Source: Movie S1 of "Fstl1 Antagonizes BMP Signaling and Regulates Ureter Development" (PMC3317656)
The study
The authors compare the urinary tracts of wild-type mouse embryos and embryos lacking Fstl1, using histology, marker staining, signalling assays and live observation of explanted organs.

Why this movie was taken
It is the wild-type reference for a companion movie of an Fstl1-null ureter, made to examine the contractile function of ureter smooth muscle. Kidneys with their associated ureters were dissected from embryos at embryonic day 18.5, placed in an in vitro culture chamber and filmed with the digital camera of an inverted Olympus microscope. This is a single view with no described stain or fluorescent marker; the paper does not explain the pink and cyan bands in the background. Nothing is labelled in the frames. The file has 195 frames of 640 by 480 pixels; frame interval, total real time and scale are not given.

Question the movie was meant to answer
Does the isolated wild-type ureter move in culture, and if so, where, how and how often?

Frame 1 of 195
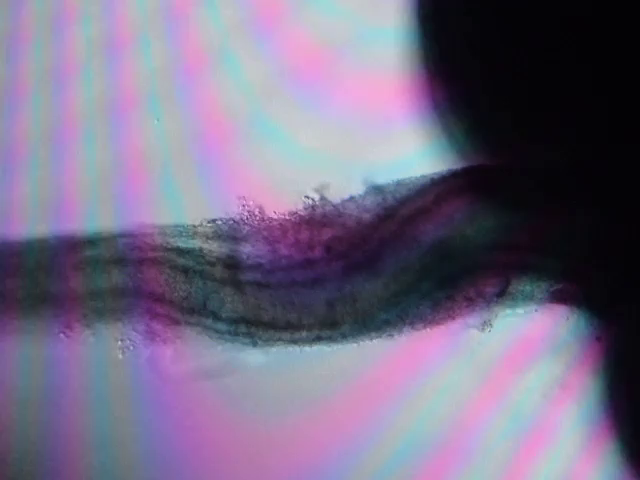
The ureter is a muscular tube that drives urine from kidney to bladder, and here its upper part leaves the kidney, the mass too thick for light to cross. From other work, its wall has an inner urothelium, a thin stroma, a smooth muscle coat and an outer adventitia. By embryonic day 18.5, a day or so before birth, the muscle is differentiated and can contract. Pacemaker cells in the renal pelvis normally start each wave; depolarisation spreads between coupled muscle cells, calcium enters, actomyosin shortens, and a ring of constriction travels toward the bladder.

Cut off from central nerves and blood flow, and probably with little or no urine to stretch it, this explant tests whether the kidney and ureter can generate that rhythm themselves. It also sets the wild-type standard for the Fstl1-null ureter.

At this moment the ureter appears relaxed: it curves gently from the kidney, with lengthwise dark lines that probably mark boundaries between wall layers, and no segment is sharply pinched. One frame cannot exclude a shallow contraction, and the bend may simply be slack. Loose cells fringing the outer surface are probably connective tissue torn in dissection. The background bands are probably optical interference, not tissue structure.

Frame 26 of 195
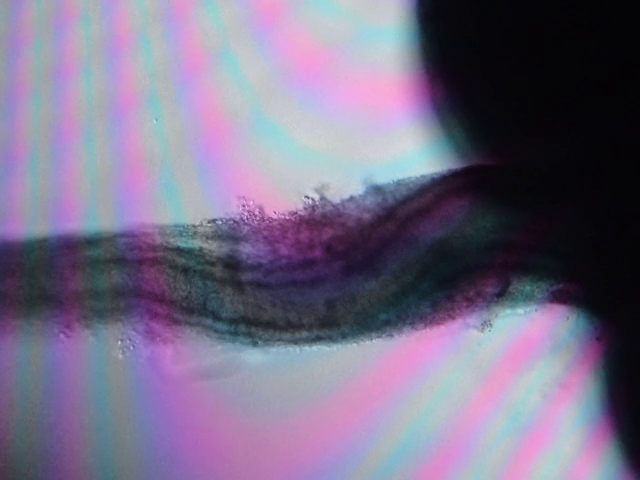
The ureter stays at rest over this interval. Its outline, the bend beside the kidney, its inner wall boundaries and the loose cells along its surface hold their places. The wall layers keep their spacing, and no constriction travels along the tube.

This steadiness supports the earlier reading that the bend is the explant's resting shape, not a contraction caught midway. It does not show that the muscle is incapable of contracting. In other ureters, peristalsis is intermittent: after each wave the muscle repolarises, lowers its calcium and relaxes until the next pacemaker signal arrives. This tissue is probably in such a pause, although it could also be inactive after dissection. Pacemaker activity inside the opaque kidney cannot be seen, and with no known frame interval, the length of the pause cannot be given.

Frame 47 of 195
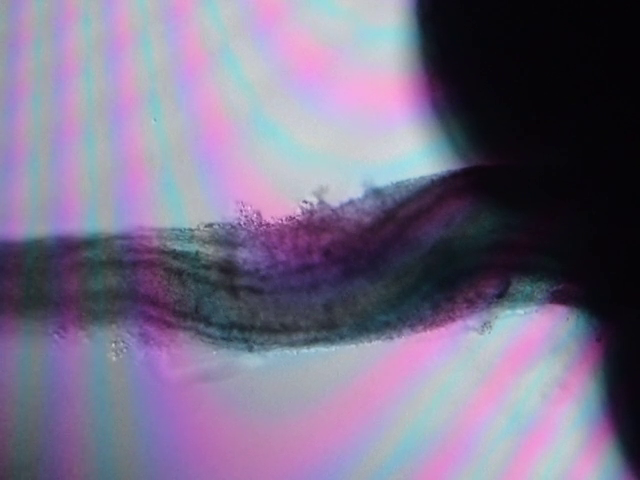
The ureter ends its pause and begins to contract in the stretch beside the kidney. It stays at rest until about frame 40; then the wall layers near the kidney exit draw together by about 5% by the end, and that stretch lengthens along the tube. Farther along, the ureter does not narrow. The bend is carried away from the kidney and toward its convex side, taking the loose cells on both surfaces with it, while the kidney margin barely moves.

This pattern fits circular muscle squeezing the first visible stretch, which becomes thinner and longer and pushes the rest of the tube ahead of it. Lengthwise shortening farther toward the bladder could add a pull, since the far segment is slightly compressed along its length. Drift of the whole explant cannot explain a change that differs between neighbouring stretches.

The long quiet period was therefore a pause between contractions, not a tissue silenced by dissection. The signal probably came from the hidden pelvis, as in other kidneys where pacemaking is densest at the pelvis (PMC9614935), but its source is out of sight.

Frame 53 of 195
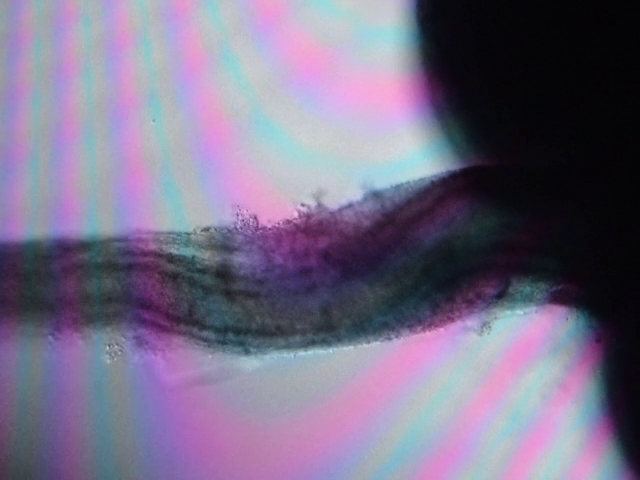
The contraction strengthens beside the kidney and its leading edge enters the bend. The wall layers near the kidney exit are now about 7% closer together than at rest, and the kidney side of the bend has started to narrow. The far side of the bend and the segment beyond it are slightly wider than at rest. The kidney margin stays fixed.

A narrowing zone with slightly swollen tube ahead of it is what a peristaltic wave heading toward the bladder should look like. The widening could be a little lumen fluid pushed forward, or simply tissue compressed lengthwise, because the far segment also shortens as the bend is driven toward it.

The bend moves steadily away from the kidney and toward its convex side, with loose cells on both surfaces carried along. Repeated video images make this look like jumps, but the underlying motion is continuous. That suits sustained muscle force better than passive slippage.

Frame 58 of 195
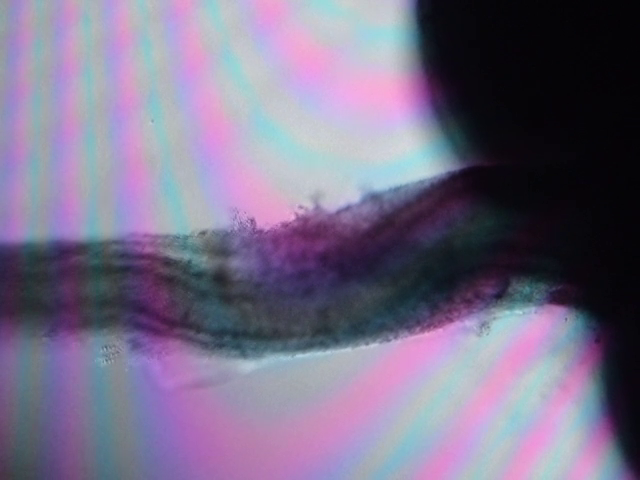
The constriction advances through the kidney side of the bend. Wall layers there draw closer during the interval, those beside the kidney are now about 8% closer than at rest, and the far side of the bend stays slightly wide. The narrowing front is therefore moving from kidney toward bladder.

The squeezed stretch continues to lengthen while the segment ahead shortens, so the bend is carried farther from the kidney. Circular contraction behind the front can produce both changes by pushing; lengthwise muscle shortening ahead could also contribute. In rat ureters much of the muscle runs lengthwise (PMC3897663), so both directions of force are plausible.

The loose cells on the convex side travel about as far along the tube as the wall beside them, so the outer tissue follows the muscle. The kidney margin hardly moves. Cells on the concave side soften in focus, which means the tube is also lifting, sinking or rolling slightly, but a change of focus would not make the narrowing pass from one stretch to the next.

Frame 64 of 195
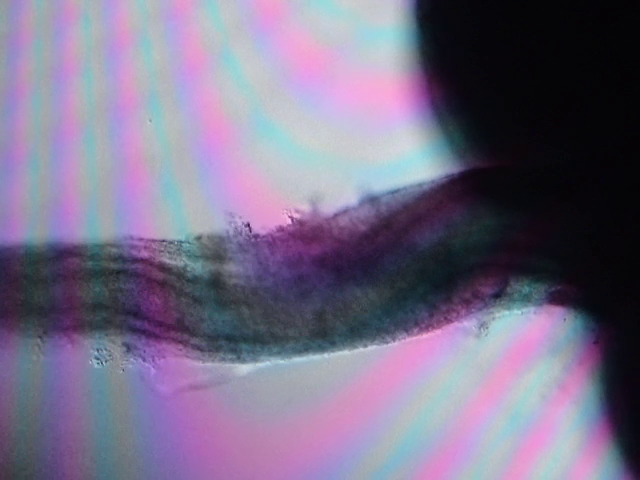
The constriction passes through the middle of the bend. Wall layers that were slightly spread here a few frames ago are now drawn together, the stretch beside the kidney is about 9% narrower than at rest, and the far segment is still slightly wide. The tube is squeezed only shallowly; it does not pinch shut in this view.

The bend keeps travelling away from the kidney and toward its convex side at an almost steady pace, and the surface cells move with it. The kidney margin beside the exit begins to follow slightly, as if the moving ureter tugs on it.

Each part of the muscle appears to switch from being compressed by its neighbour to contracting itself, so activation probably spreads from cell to cell along the wall. Loose cells on the convex side sharpen as the tube changes height, and a slight roll may accompany the squeeze, but the ordered advance is hard to explain by settling of a slack explant.

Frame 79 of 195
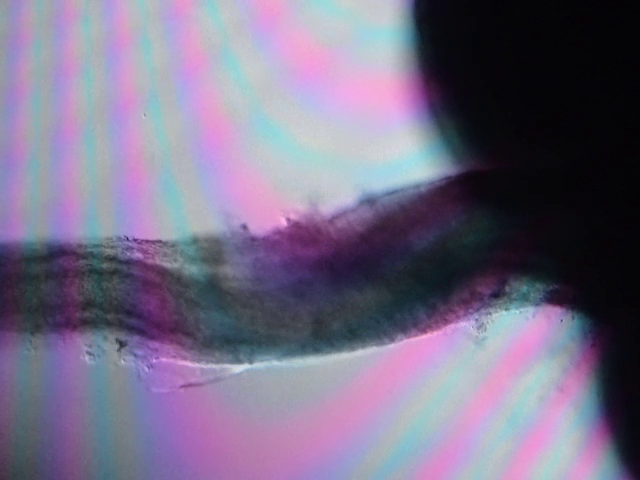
The peristaltic constriction leaves the bend and enters the segment beyond it. The stretch beside the kidney reaches its tightest point, with its wall layers about 11% closer than at rest, while the front reaches the junction between bend and far segment. The tube farthest from the kidney is still slightly wide around frame 71, then begins to narrow from its kidney side.

The bend's travel away from the kidney slows and peaks near the end, after shifting by roughly a third of the far segment's width. The slowing is expected if the push from behind fades once the front has passed the bend and the newly active muscle beyond it starts to lengthen in turn.

The loose cells on the convex side go farthest, and their dark clump and a thin outer fold come into focus as cells on the concave side blur. The tube therefore also changes height or rolls. The kidney exit follows only a little, so drift is a small part of the motion.

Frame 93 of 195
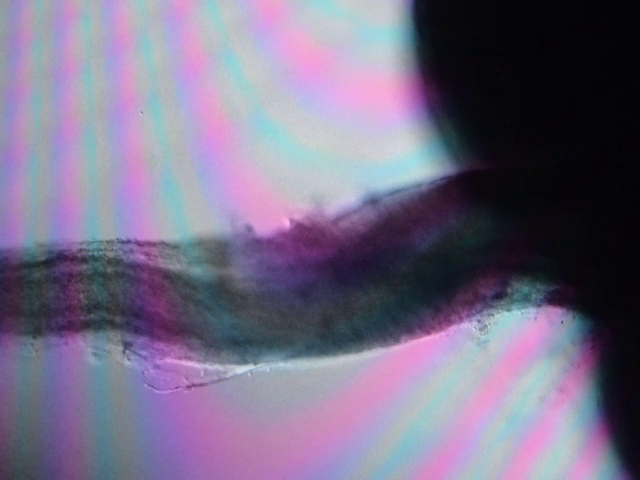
The constriction sweeps through the far segment of the ureter and reaches the edge of the view. The concave wall there moves more than the convex wall, and the segment changes from slightly wide to about 3 to 6% narrower than at rest. The squeeze that began beside the kidney has thus crossed the whole visible ureter in the direction of the bladder.

As the front passes, the bend rebounds toward the kidney, and the dark clump of outer tissue reverses with it. The far segment meanwhile swings toward the convex side. The rebound probably combines elastic recoil with lengthening of the newly squeezed far segment, which had been compressed along its length and now extends. The motion is spread across the interval.

The kidney margin hardly moves, so drift cannot explain it. Tilting still accompanies the swing, as the sharpened outer fold shows, but tilt alone would not give the same order of narrowing from one end of the ureter to the other.

The stretch beside the kidney remains tight and has only begun to ease, so each part stays contracted well after the front has gone by.

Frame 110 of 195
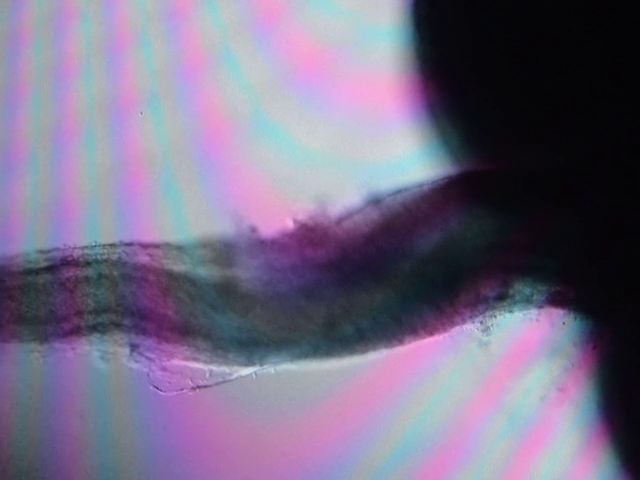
The far segment reaches its tightest state while the stretch beside the kidney begins to relax. The far wall layers are about 4 to 6% closer than at rest near the middle of the interval. Near the kidney they spread apart slightly, although they remain clearly closer than before the wave. Relaxation is thus following the contraction away from the kidney, as expected when the muscle that fired first also recovers first.

The bend continues back toward the kidney throughout, and the outer fold and its clump go with it. The far segment completes most of its swing toward the convex side. Recoil of the stretched tissue probably drives the return, helped by muscle that no longer pushes the bend away.

The kidney margin holds nearly still. The squeeze stays shallow in this view, and whether the lumen closes cannot be seen because the wall is too dense.

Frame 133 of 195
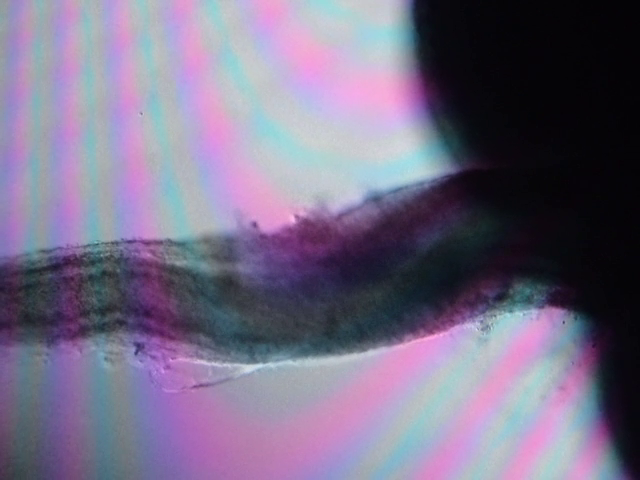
The ureter relaxes, beginning beside the kidney and continuing into the far segment. The wall layers spread apart over the whole interval: the stretch near the kidney regains more than a third of the width it lost, and the far segment most of its own. The bend starts back toward the concave side early, while the far segment turns back only later, so the reversal also passes away from the kidney.

This is probably muscle lowering its calcium and letting the stretched wall recoil. The bend also slides a little farther back toward the kidney. Its motion is slower than the shift during contraction, as passive recoil or gradual loss of force would give.

The kidney margin moves only slightly. The outer fold fades while its clump sharpens, so the tube is also changing height or tilt as it relaxes.

The middle of the bend stays narrower than at rest, which could be residual tension or a lasting change in how the bend lies.

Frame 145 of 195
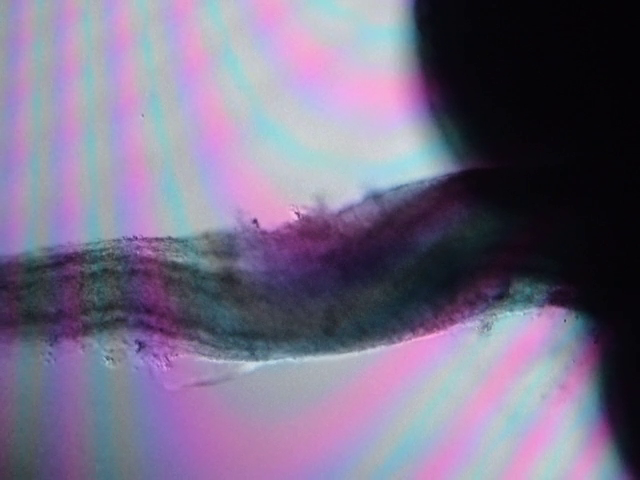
The relaxing ureter keeps lifting steadily toward the concave side of its bend. The bend and far segment rise together, loose cells move with them, and the wall layers beside the kidney continue to spread. The earlier slide back toward the kidney has almost ended, so the remaining motion is mainly sideways.

This steady recovery fits muscle whose force has faded, leaving the elastic wall and connective tissue to return the tube toward its resting place. No new narrowing starts beside the kidney, so a second wave has not begun.

The clump and nearby loose cells sharpen while the outer fold blurs, which points to continued rolling or a change in height. The kidney margin also creeps back slightly.

The wall boundaries in the far segment look slightly wavy. That segment is still a little shorter than at rest over part of its length, which could buckle the inner layers, though sharper focus may also make them stand out.

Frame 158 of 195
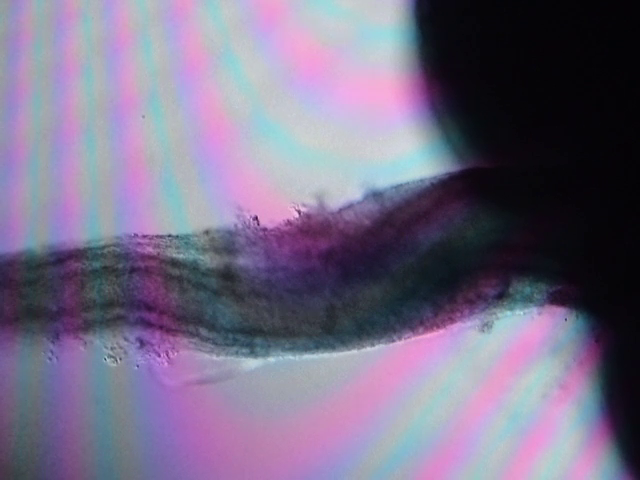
The ureter continues to relax toward its resting position, rising toward the concave side of its bend at nearly the same pace as before. Both edges of the far segment and the convex edge of the bend lift together, and the kidney margin shifts back slightly as well. Beside the kidney the wall layers have regained roughly their resting spacing, so the squeeze there has been released; the bend remains slightly narrow.

Loose cells on the concave side of the tube sharpen and the outer fold fades. A return of the tube to its earlier height, perhaps with some rolling, fits this better than new muscle activity.

The wavy inner boundaries persist. A wall still slightly short along its length could keep them that way, as could low residual muscle tension. The slow, even recovery resembles the elastic end of a contraction cycle, and no fresh constriction appears at the kidney end.

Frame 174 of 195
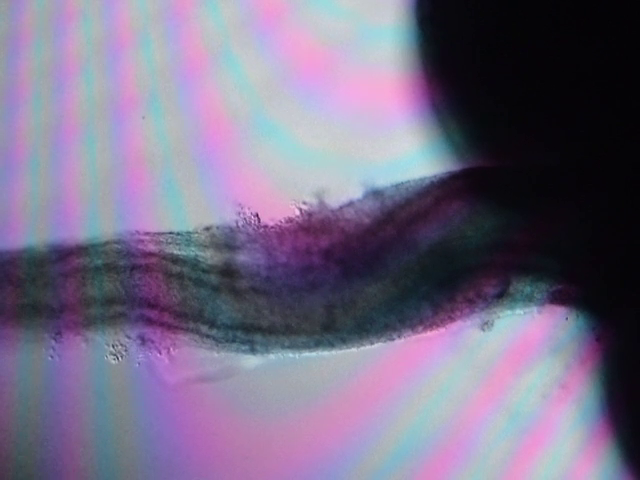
The ureter keeps recovering toward its resting position, now a little more slowly. The bend and far segment rise together toward the concave side throughout the interval, the loose cells follow, and the kidney margin creeps back slightly. The wall layers change their spacing very little in most of the tube, so most of the width lost in the contraction had already been regained.

Slowing motion with little change in width fits elastic recoil of a relaxed or nearly relaxed wall. A trace of muscle tone could still be fading. Nothing at the kidney end suggests that the pacemaker has launched another wave.

The inner wall boundaries again arch where the far segment joins the bend, and loose cells on the concave side stay crisp while those on the convex side and the outer fold soften. The tube is therefore also returning to its earlier height and tilt.

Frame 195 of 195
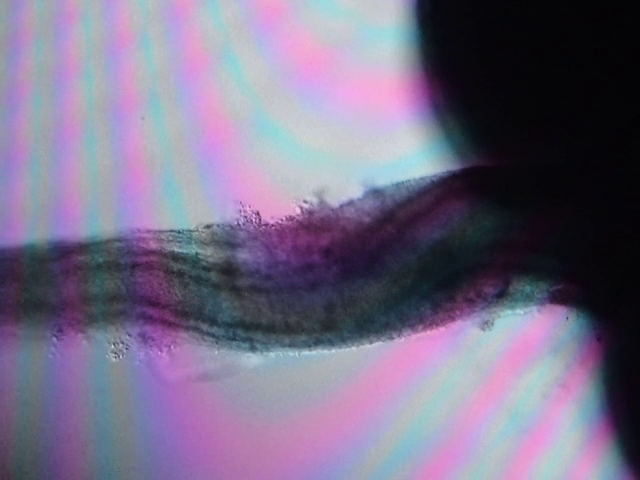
The ureter ends the movie close to its resting position, still creeping toward the concave side but more slowly than before. The far segment, the bend and the loose cells rise by a small amount, while the kidney margin barely moves. The tube keeps its width, and no second constriction starts beside the kidney. This decay fits elastic settling after the muscle has relaxed.

Recovery is not quite complete: the bend remains slightly farther from the kidney and slightly narrower than at the start. Friction with the chamber, residual muscle tone or a changed lie of the tube could each account for that.

Over the whole movie, the isolated ureter contracts once. A shallow constriction begins beside the kidney, crosses the visible ureter toward the bladder, displaces the tube and is followed by slower relaxation. One cycle gives no rhythm, and without a frame interval no rate.

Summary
The ureter moves urine by peristalsis: in other work, pacemaker activity in the renal pelvis triggers calcium entry and shortening in coupled smooth muscle, and a contraction spreads toward the bladder (PMC9614935). This explant had no central nerves or blood flow, so any rhythm would have to arise within it.

The ureter was quiet until about frame 40. Wall layers beside the kidney then drew together, and the narrowing passed through the bend around frames 54 to 70 and through the far segment around frames 80 to 86, at which point it reached the edge of the view. The squeeze was shallow, about 10% beside the kidney and 4 to 6% in the far segment, and the tube ahead of it was slightly widened and shortened. The bend was driven away from the kidney until about frame 77, by up to a third of the far segment's width, then rebounded.

Relaxation was slower than contraction. It began beside the kidney, and the tube was still creeping back at frame 195. This order of events is best explained by one peristaltic wave. Tilt, a change in height and small movement of the kidney accompanied it.

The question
The movie answers most of it. The isolated wild-type ureter does move: it makes one contraction that travels from kidney toward bladder. Compare frame 1 with frames 53, 79 and 93 to see the displaced bend and then the far segment swing, and frame 195 for the return. The narrowing is easy to miss because the whole tube moves much farther than its walls approach each other, and the loose outer outline changes less than the wall layers. Muscle force is inferred from the motion; calcium and lumen closure are not visible. Only one cycle is seen, so the movie gives no frequency, and the missing frame interval rules out a speed in real time. The Fstl1-null ureter in the companion movie, which is much more kinked, also moves, so one pair of untimed recordings cannot show whether rate or strength differs.

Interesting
1. Tissue ahead of the constriction widens by 2 to 5% and shortens before it is itself squeezed, while tissue behind the front lengthens. Circular muscle may push the tube forward, or lengthwise muscle ahead may pull it; rat ureter muscle runs mainly lengthwise (PMC3897663). The order is clear, the cause a guess. Calcium imaging together with wall tracking would show whether the shortening is active.

2. The inner boundaries in the bend blur by frame 93 and partly return by frame 195, and those in the far segment look wavy around frame 145. The urothelium and stroma may fold as the wall shortens, but focus could explain it, so my confidence is low. Optical sections of labelled layers during movement would decide.

3. A thin outer fold comes into sharp focus between frames 79 and 110 and fades as the tube returns. It may be loosened adventitia that lets the muscular tube slide or roll. I am moderately sure it is outer tissue, but unsure of its function. Labelling adventitial cells and tracking them against muscle, with and without calcium-channel block, would test this.

